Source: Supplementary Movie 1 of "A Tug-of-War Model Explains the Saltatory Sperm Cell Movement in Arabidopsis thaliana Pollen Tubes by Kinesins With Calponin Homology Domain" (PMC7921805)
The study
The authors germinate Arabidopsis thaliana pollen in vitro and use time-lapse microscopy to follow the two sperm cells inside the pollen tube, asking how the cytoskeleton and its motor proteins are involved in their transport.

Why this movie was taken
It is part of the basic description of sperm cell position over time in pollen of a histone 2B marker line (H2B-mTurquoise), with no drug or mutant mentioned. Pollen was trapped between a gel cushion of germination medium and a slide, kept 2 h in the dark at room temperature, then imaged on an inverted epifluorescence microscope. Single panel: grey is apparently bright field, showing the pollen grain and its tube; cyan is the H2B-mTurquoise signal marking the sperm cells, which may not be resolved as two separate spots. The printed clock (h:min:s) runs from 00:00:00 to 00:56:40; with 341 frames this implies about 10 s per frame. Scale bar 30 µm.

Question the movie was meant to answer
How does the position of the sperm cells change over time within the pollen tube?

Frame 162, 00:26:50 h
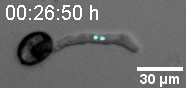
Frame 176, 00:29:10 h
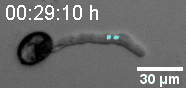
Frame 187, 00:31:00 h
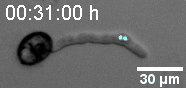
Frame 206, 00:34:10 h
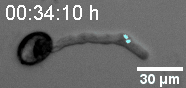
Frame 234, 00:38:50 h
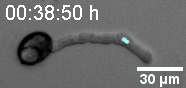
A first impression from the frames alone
The sperm pair makes about half a turn at the bend and probably swaps which cell leads. Seen in the notes' frames: between about 31:40 and 32:30 the line joining the two H2B-mTurquoise nuclei swings from along the tube, past perpendicular, to along the tube again, with little net travel; the taller nucleus trails before and leads after. Established: the male germ unit is usually described as having a defined polarity, with one sperm cell linked to the vegetative nucleus. Inference: the linkage allows a pivot, so leading position need not be fixed. The nuclei carry one marker, nearly merge mid-turn and are sampled every 10 s, so the turn is firmer than the swap of identity.

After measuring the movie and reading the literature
Linked sperm pair probably turns end for end
In one growing pollen tube, on one occasion, the two joined sperm nuclei swing round by about half a circle in roughly 30 seconds and probably exchange front and rear places, a kind of position change the source paper already reports and shows.

Two sperm cells ride inside the pollen tube, joined to each other and usually to the vegetative nucleus. The first reader saw the pair turn about half a circle near a bend and suggested that the leading cell changed. What follows is 1 event in 1 tube. The tests that would settle it (distinguishable nuclei, 3D, faster sampling) cannot be run on these files.

The swing is in the pixels. The line joining the nuclei lies near the tube axis until frame 192, is at 63 degrees in frame 193, at -34 (equivalently 146) in frame 194, and near the axis again from 195. That is about 30 s, with the pair's centre moving about 1.3 um. In 59 other frame steps with the spots equally close, the axis never moved more than 17.4 degrees.

Whether the ends exchanged is inferred. The middle step could be +83 or -97 degrees, and the overlay is clipped, so brightness gives no identity. Outline helps: the rear nucleus was the one broader across the pair axis in 171 of 182 resolved frames before the turn, and the front one was in 16 of 16 frames after it. An earlier near-merge left this label unchanged. The differently compressed Movie 2 shows the same flip, but it is the same recording, so not a repeat.

Several measurements weaken this. The label had faded almost to zero in frames 191-192, before the turn. Only three later frames match the earlier pair angle. After frame 237 the label is mixed, negative in 16 of 47. A first shape test on Movie 2 was inconclusive before the turn. I put exchange at about 0.7, an out-of-plane roll at 0.15 and approach-and-separate at 0.12.

Nothing tests the cause. A role for the bend rests on one coincidence, and the vegetative nucleus and the cage are not visible. Movie 3 shows another pair in transverse poses without resolving order; Movie 4 shows no obvious swap but samples once a minute.

The authors already report the phenomenon: sperm cells 'sometimes change their position (Supplementary Movie 2)', reorienting the cage without affecting transport. Movie 2 is 28:40-48:40 of this tube and contains the turn. Figures 1, 2, 4 and 7 plot no pair angle. The nearest other paper opened, PMC8062503, concerns the order of the vegetative nucleus relative to the pair.

What remains as addition is a duration, an angle sequence and modest identity evidence. The finding is probably real but already in the source paper, so interest is low.

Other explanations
1) Roll or tip out of plane: two non-round nuclei turn about their own or the pair's long axis and exchange apparent outlines without exchanging ends. FOR: the label was already fading at 191-192, one plane only. AGAINST: does not by itself give the 17-63-146-174 deg axis sequence. Total overlay area shows no clear change (20-26 before and after), but thresholding makes that weak. About 0.15.
2) Approach and separation without exchange (+45 then -97 deg). FOR: angles allow it. AGAINST: needs the larger reversing step and a coincident, lasting outline change. About 0.12.
3) Display, fit or compression artefact. FOR: flat-thresholded 4 px spots. AGAINST: no repeated frames, same result in the differently compressed copy, though both share one acquisition. About 0.03.
Cause, separately: passive deflection at the bend, cytoplasmic flow or active pulling on the microtubule cage. None can be told apart here.

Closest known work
PMC7921805 (source; text, figures and movies opened): nearest, and the same tube and clip; position change is stated and shown. Left as new: only the roughly 30 s timing, the angle sequence and the outline evidence for exchange.
PMC8062503 (opened at passages): vegetative nucleus ahead in 96-100% of wild-type tubes and sperm ahead in 93-96% of wit1/2 tubes. Order of nucleus versus pair, not exchange between the two sperm cells.
PMC11211427 (opened at passages): back-and-forth male germ unit transport; no sperm exchange in the passages read.
PMC11828830 (opened at passages): static electron microscopy, one sperm cell tip in close contact with the vegetative nucleus.
PMC11286290 (opened at one passage): germ unit linkage; no exchange found there.

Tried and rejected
Area as identity label: rear/front ratios scatter around zero in most blocks. Image-axis height: the rear nucleus looks taller again in 200-210 once the pair tilts, so the pair frame was used. Resolved-frame baseline for angle steps: excludes the event by its own threshold; replaced by 59 steps of matched closeness. Cyan-minus-red shape test in Movie 2: mixed signs before the turn; replaced by the green channel, a choice made after seeing the first result. Later near-merges (213-235, after 300): not resolved. Movie 3 as a repeat: unresolved. Seven searches found no other open paper measuring sperm-sperm exchange; title and abstract matching makes that weak.

